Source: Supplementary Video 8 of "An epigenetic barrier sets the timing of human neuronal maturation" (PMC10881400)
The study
The authors make cortical neurons and forebrain organoids from human pluripotent stem cells, follow how they mature over weeks, and test whether chromatin regulators acting in progenitor cells influence that timing.

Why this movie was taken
It is the treated half of a pair; Supplementary Video 7 is the DMSO control. Organoids from the WA09 (H9) stem cell line were given GSK343 (4 µM), an inhibitor of the histone methyltransferase EZH2, from day 17 to 25 only. They were infected at day 45 with lentivirus encoding the calcium sensor GCaMP6m (brighter when calcium rises) and filmed intact at day 55 by light-sheet microscopy at 37 °C. Single greyscale panel, one field of view, 31.3× effective magnification; no printed clock or scale bar. Recorded at 5 frames per second; 600 frames, so about 2 min, played at 100 frames per second. About half the frames in the file are repeats, so the exact time per distinct frame is unsure.

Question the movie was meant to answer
What spontaneous calcium activity do cells in a treated organoid show, in which cells, how often and how strongly?

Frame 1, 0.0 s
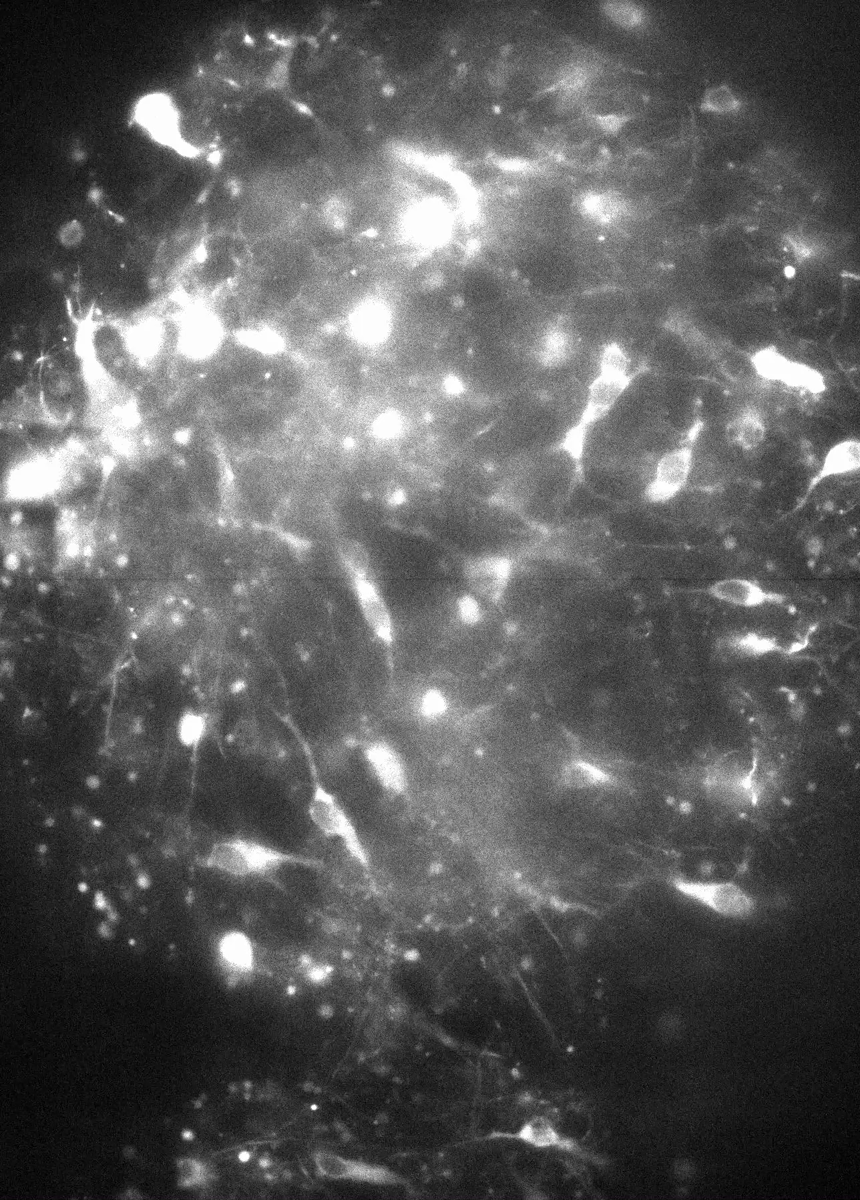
This day-55 organoid is a young forebrain-like tissue in which scattered infected neurons carry GCaMP6m; a single frame cannot yet show whether they are firing. Many labelled cells have spindle-shaped or pear-shaped somata with one or two main processes, the form of young, sparsely branched neurons, though some could be progenitors since the lentivirus is not described as neuron-specific. Several somata have a bright cytoplasmic rim around a darker nucleus, as expected of a sensor largely excluded from the nucleus in healthy cells. The saturated round bodies on the upper left may be strong expressers, calcium-loaded or dying cells, and small bright specks are probably debris or cut-across processes; saturation would hide further calcium rises in the brightest ones.

In young neurons generally, depolarization opens voltage-gated calcium channels, and calcium then falls over seconds as pumps clear it. Synaptic input, including GABA that is often still depolarizing, can trigger or coordinate such events. EZH2 deposits the repressive mark H3K27me3; GSK343 blocked it only on days 17–25, when progenitors predominate, so any effect now would have to be inherited by their neuronal progeny. The film tests which cells flicker, how often and whether together; attributing that to treatment requires the DMSO control.

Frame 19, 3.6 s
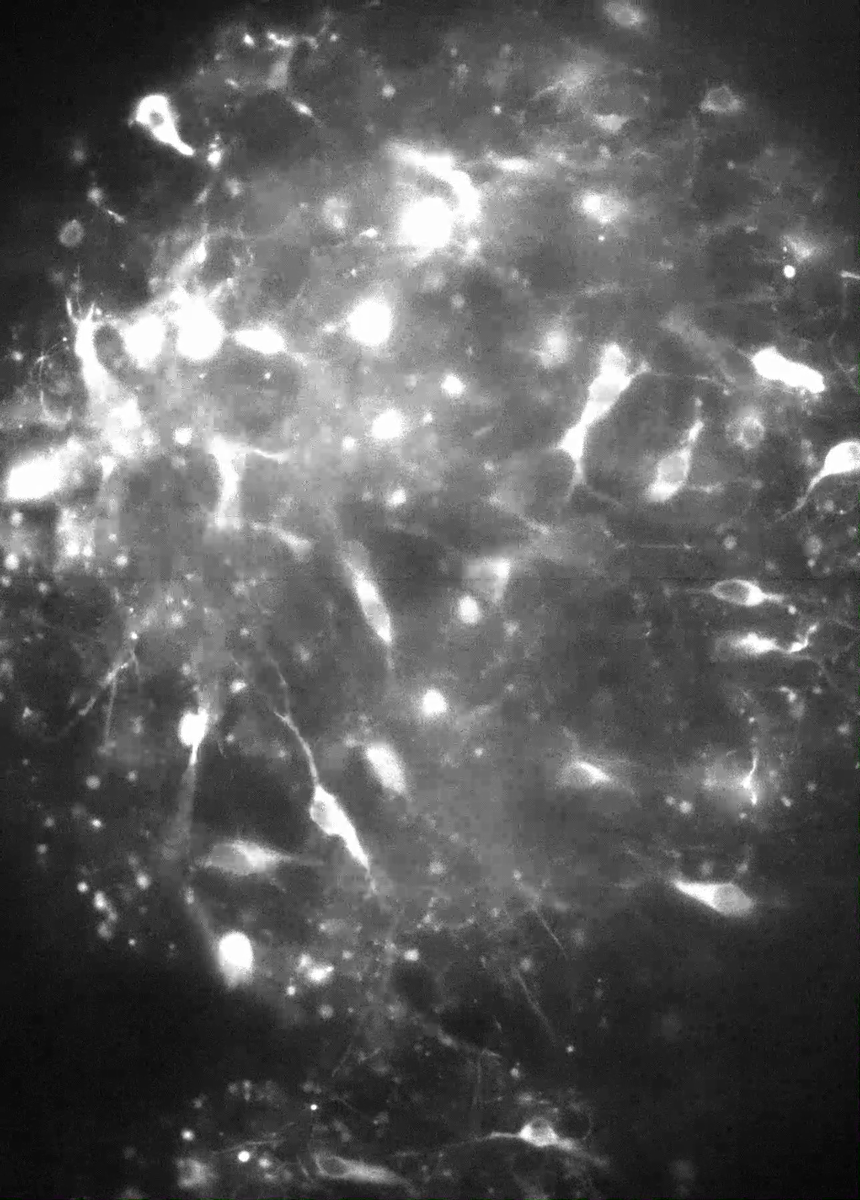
Individual neurons are firing calcium transients on their own schedules. The bipolar neuron in the lower part of the organoid jumps in GCaMP6m signal between 0.6 and 1.2 s, with soma and both processes lighting up within one sampled step, then dims slowly and is still above its starting level at 3.6 s. This fast rise and slow fall suits a brief burst of spikes opening voltage-gated channels, followed by calcium clearance and the sensor's own slow decay; store release is less likely but not excluded.

The elongated neuron on the right brightens around 2.4–3.0 s. By 3.6 s a branched cell near the crowded left side and fibres around the round soma below it rise almost together, perhaps through shared input, though one coincidence cannot show this. Many labelled neighbours stay steady.

A correction: the saturated cell at the upper left edge dims until its dark nucleus shows, so it was probably a neuron recovering from an earlier transient, not a dying cell.

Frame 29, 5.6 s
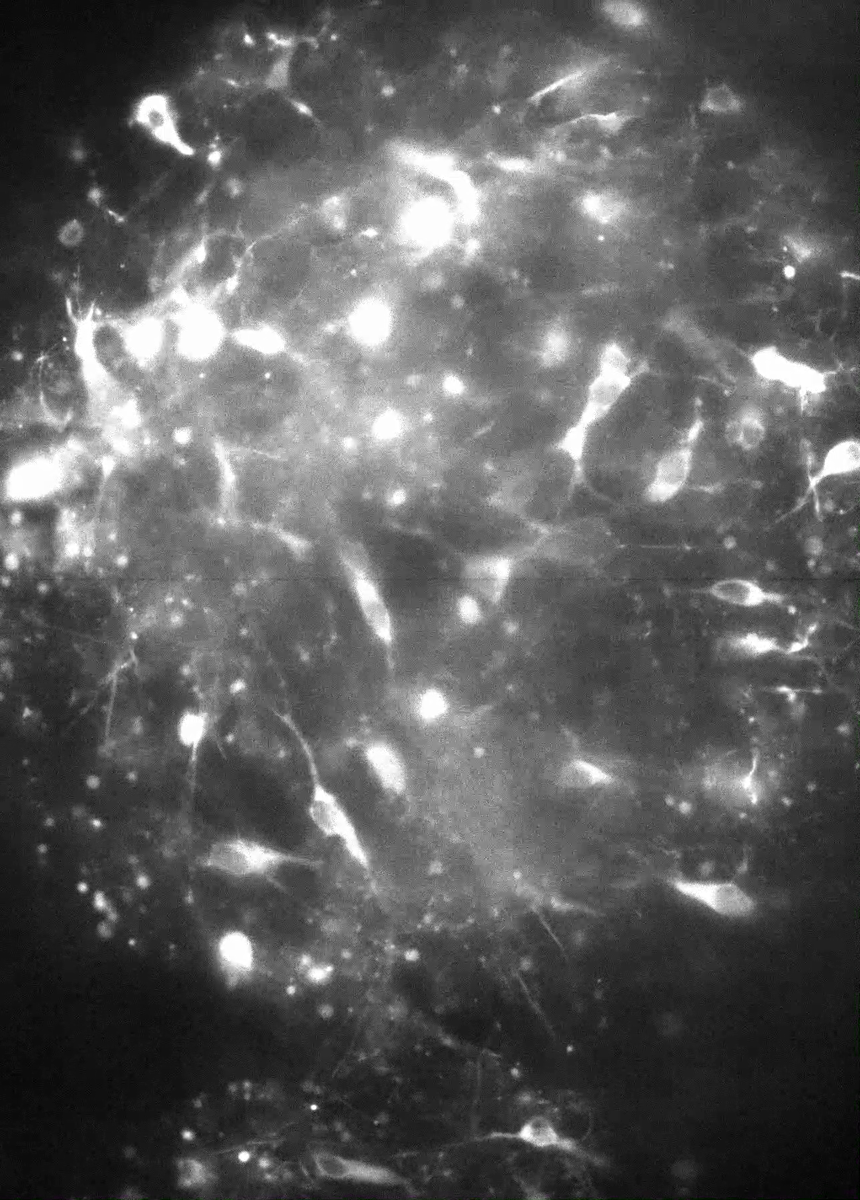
Activity has passed to a different set of cells. While the earlier responders recover, several neurites brighten together at about 4.5–5.0 s: two near the top of the organoid, a long one running from the crowded left cluster toward the bright central soma, and a long process running down near the right edge. Neighbouring somata stay steady and equally sharp, so a focus shift is unlikely. Calcium is probably entering as spikes spread through these axons or dendrites, whose somata may lie outside the light sheet. Their similar timing at distant sites hints at shared input or one wide arbor, but most labelled cells do not join in, so this is no organoid-wide burst.

The spindle-shaped neuron at the lower left fires near 4.4 s, about 3 s after a first rise near 1.2 s, and a diffuse glow beside the bipolar neuron rises near 5.2 s, probably from a cell outside the light sheet. The branched left cell and the fibres by the round soma lose half their signal in about 1.5–2 s, whereas the lower bipolar soma takes about 2.6 s, perhaps because its calcium load was larger.

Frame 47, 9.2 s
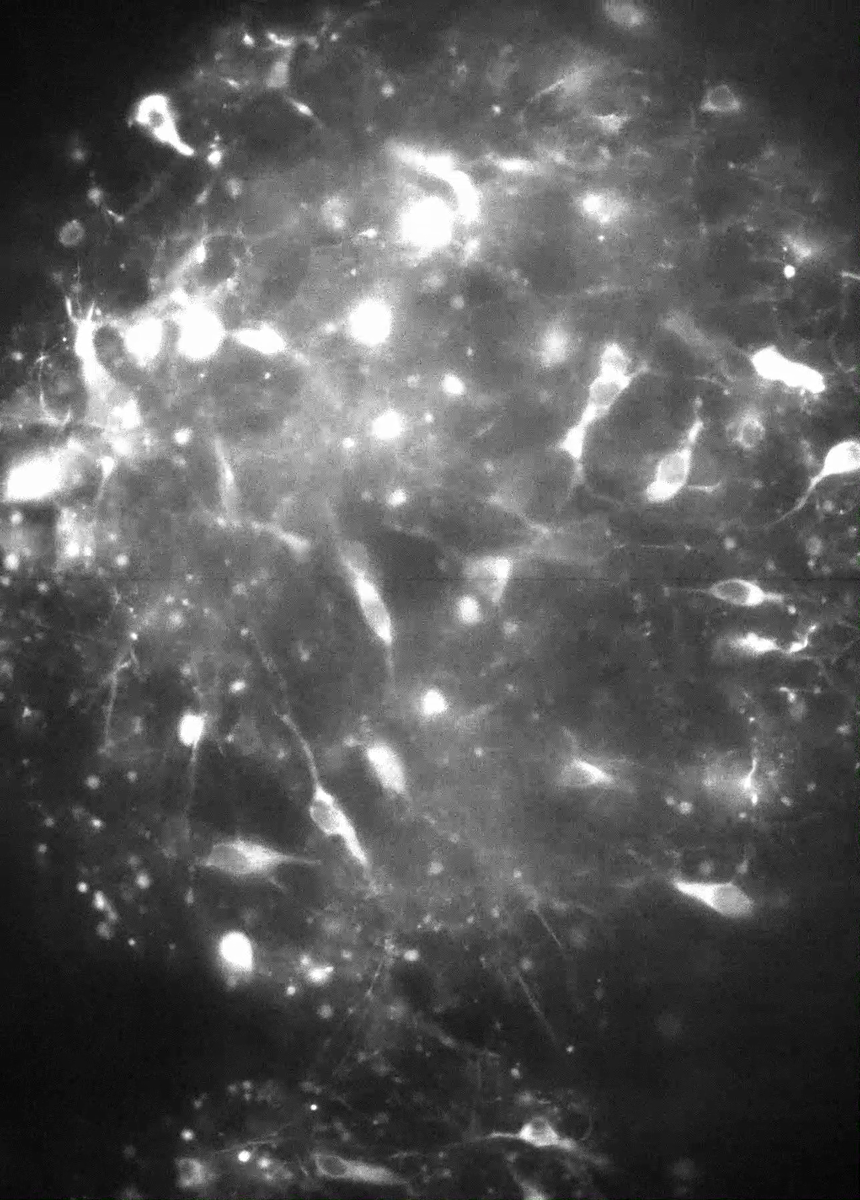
The organoid is in a lull: most of the recent responders are clearing calcium and only a few cells start new events. The two neurites near the top lose most of their signal within about 2 s of their peak, and the long process toward the bright central soma also sinks back. Thin neurites have a large membrane area for their volume, so pumps and exchangers can empty them quickly. The lower bipolar neuron is now close to its resting signal, consistent with slower clearance from a larger, sensor-rich soma.

The pear-shaped neuron on the right fires at about 6.8 s and then eases back, its nucleus showing again. It is not the taller, elongated neuron beside it, which fired near 2.4 s, so two neighbours have acted separately. The spindle-shaped neuron at the lower left fires again near 7.8 s, its third event about 3 s apart, which makes it the most regular cell so far. A blurred neuron near the organoid's lower edge brightens at about 7.6 s and a process close to it at about 8.8 s, probably as spikes invade them. Most labelled somata stay steady, so activity remains sparse and staggered, with no network-wide burst so far.

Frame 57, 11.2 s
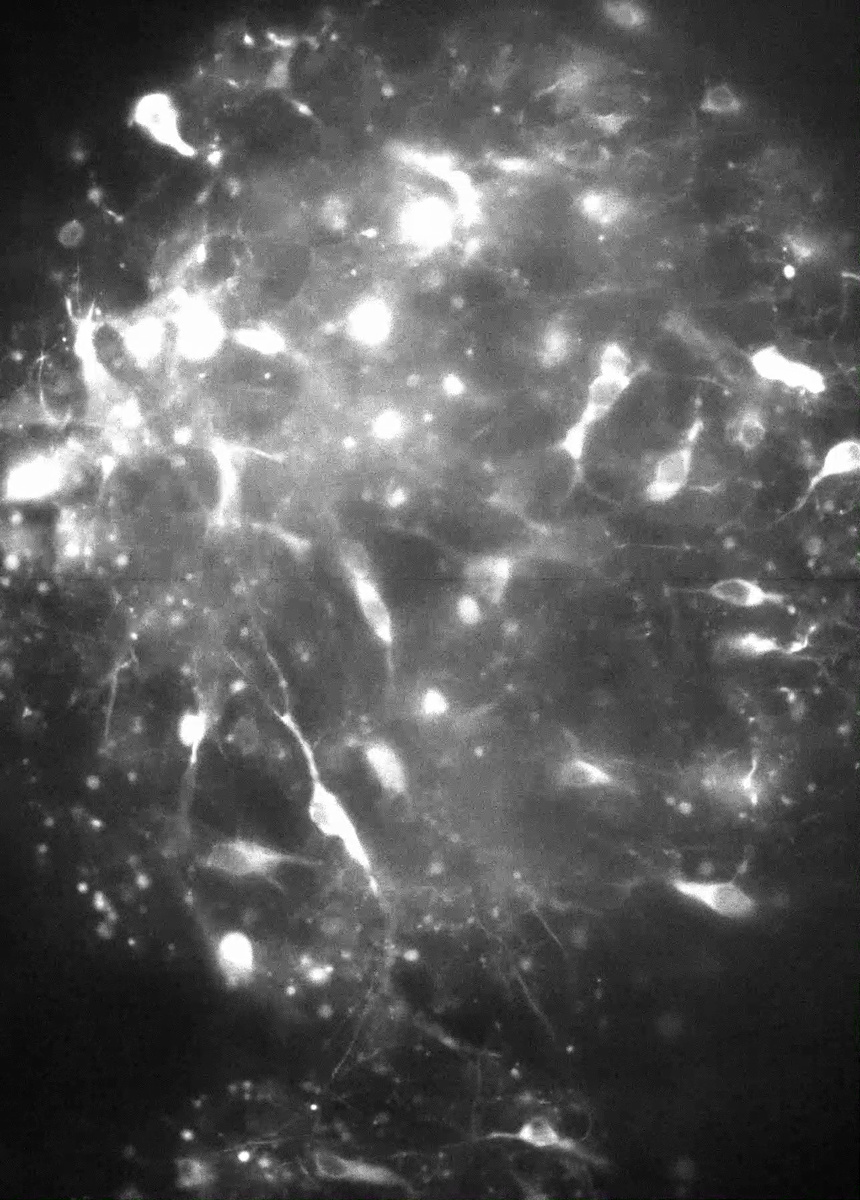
The lull ends as several neurons fire again, showing that individual cells produce repeated transients. The branched left cell starts to brighten at about 9.8 s, along with the process below the small round soma. Both are stronger at 10.2 s, when the neuron at the upper left edge also lights up and its dark nucleus is masked again. The first two also rose together near 3.6 s, so this repeat strengthens the case for shared synaptic input or a direct connection, though chance remains possible. The branched cell stays bright to 11.2 s, probably from sustained or repeated spiking.

The lower bipolar neuron does not join them: it fires between 10.8 and 11.2 s, about 10 s after its first event. Calcium rises in its soma, forked upper process and long lower process within one sampled step, as expected if spikes invade the whole cell; a slow store-release wave fits less well. Most neighbours remain steady, so any coordination is confined to a small group.

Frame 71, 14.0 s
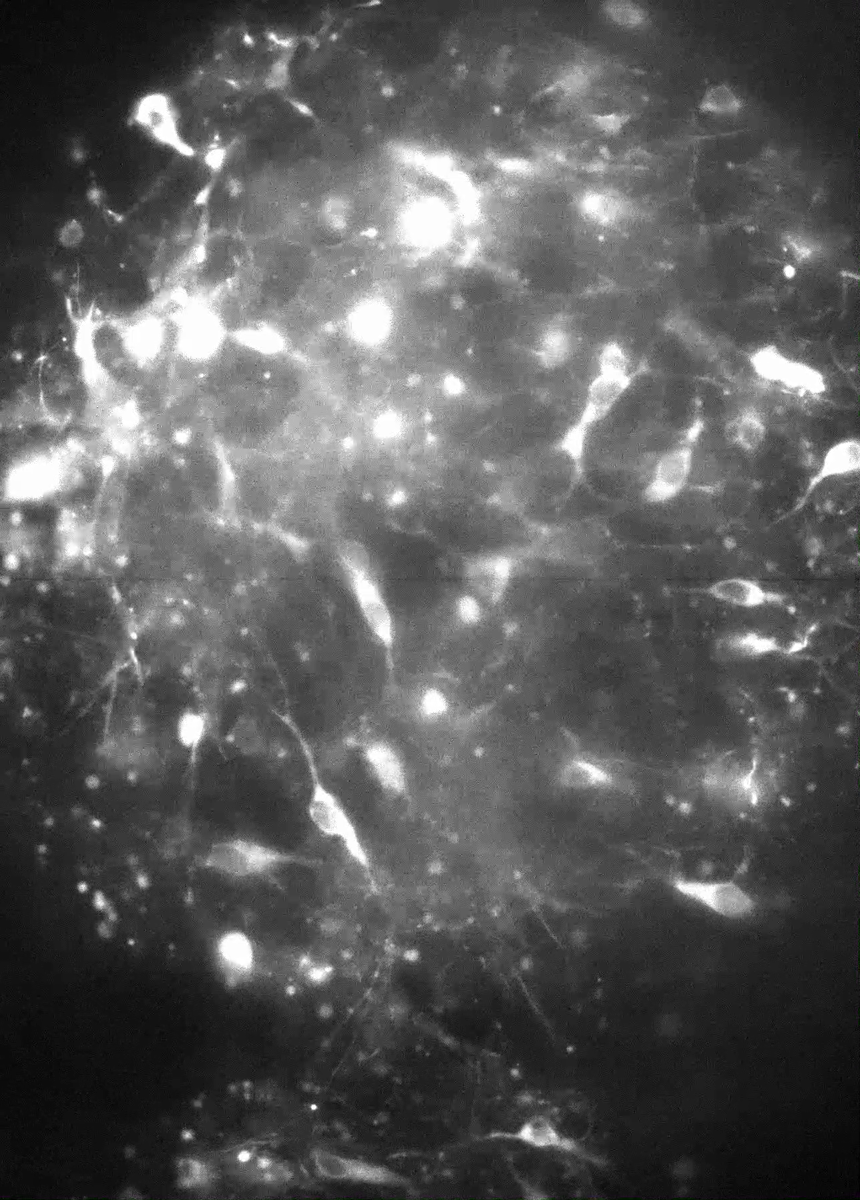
The responders are now clearing calcium at different rates while activity moves into fine processes of other cells. The branched left cell stays bright until about 11.6 s, then falls, and its thin side branch is nearly lost by 12.6 s. The process below the small round soma fades too, so the pair that rose together also recovers roughly together. The lower bipolar neuron loses signal first in its fine distal branches, with half gone in about 1 s, while its soma takes about 2.4 s and is still bright at 14.0 s, again consistent with faster clearance where membrane area is large for the volume. The upper left edge neuron shows its dark nucleus again by 13.0 s, completing a second transient.

Two left-margin neurites fire separately. One thin branch brightens by about 11.6 s; the forked neurite follows at 13.6 s together with a blurred body at its lower end, as both did near 0.8 s. That body is therefore probably the forked neurite's soma, slightly out of focus, and the thin branch belongs to another cell. A beaded process between the edge neuron and the crowded cluster brightens at about 13.2 s, probably from spikes in an axon. The lower-left spindle neuron fires again near 12.4 s, while most somata remain steady.

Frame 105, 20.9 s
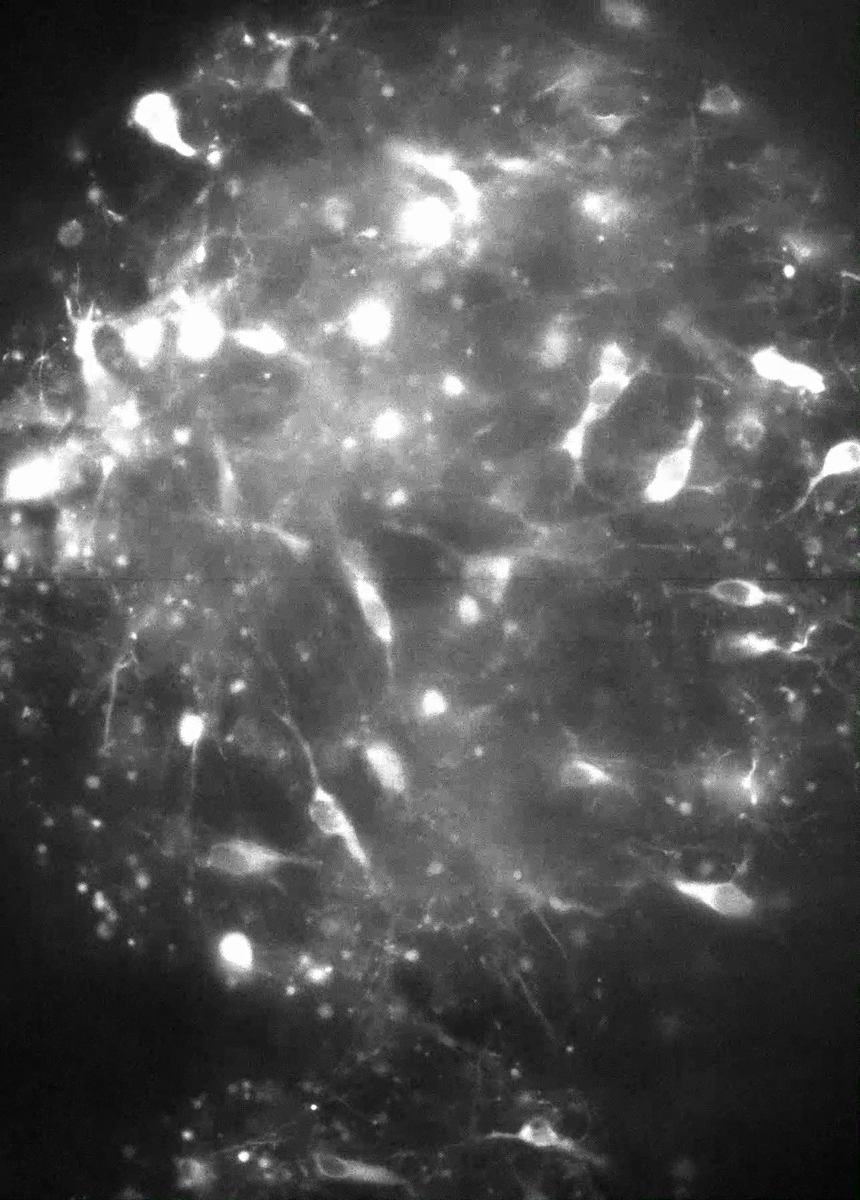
Two groups of cells are repeating earlier activity about 10 s later, so these neurons seem to fire in recurring bouts. At about 15.2–15.6 s the long neurite between the crowded left cluster and the bright central soma lights up with both neurites near the top and the long process near the right edge; all fade over the next 2–3 s. The same places rose together near 4.5–5 s, which makes shared input or a common parent axon more likely than chance, though two coincidences are not proof.

The upper left edge neuron fires again at about 19.5 s, hiding its nucleus about 9.8 s after its previous event. The pear-shaped neuron on the right fires slightly earlier, near 18.8 s; both are still bright at 20.9 s. Nothing visible links them, and the pear-shaped cell fired alone near 6.8 s, so independent firing is the simpler reading.

The spindle-shaped neuron at the lower left fires near 15.2 and 18.2 s, keeping its spacing of about 3 s, probably because it is intrinsically excitable or steadily driven. The lower bipolar neuron keeps clearing calcium, and a short process in the lower right brightens by 20.9 s, probably a new local event. Most somata stay steady.

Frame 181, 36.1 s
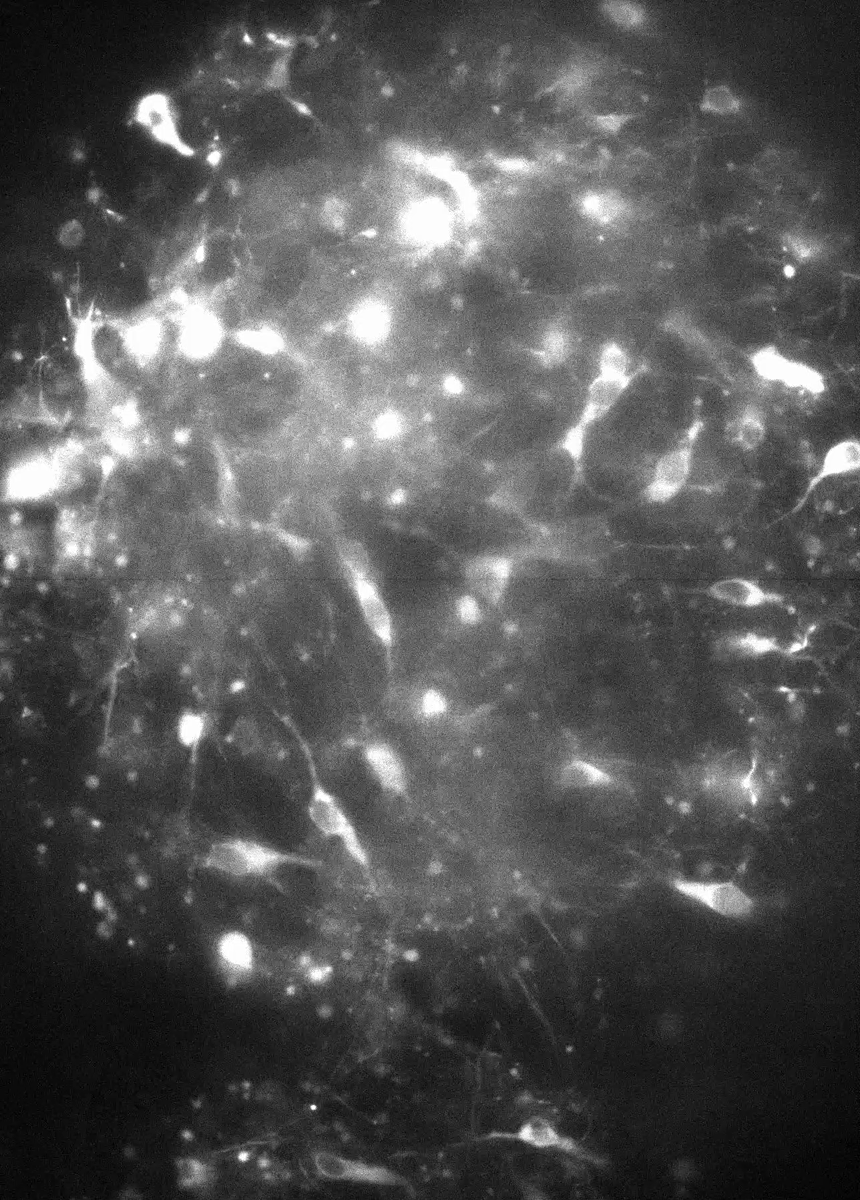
Firing continues in scattered cells, each on its own schedule, and the roughly 10 s recurrence seen earlier is not a common rhythm. The upper left edge neuron shows its dark nucleus from about 24 s, fires again at about 31.4 s, and is recovering by 36.1 s, some 12 s after its last event. The lower bipolar neuron shows no new event, so its burst near 11 s is followed by 25 s of quiet. The lower-left spindle neuron keeps firing every few seconds, with events near 24.4, 25.6, 29.8, 33.5 and 35.7 s. The forked left-margin neurite and the blurred body at its base fire together near 23 and 31 s, and the beaded process below the edge neuron near 29 s. Each cell probably fires when its own excitability and input allow.

The pear-shaped neuron on the right stays bright for long because it fires twice: a second rise comes at about 26 s, before calcium from the first has fully cleared, and its nucleus then reappears. This is repeated spiking, not slow clearance. A diffuse glow beside the bipolar neuron rises near 21.5 s, and a short neurite by the small bright central soma near 30.4 s. Most somata stay steady, so no network-wide burst is seen.

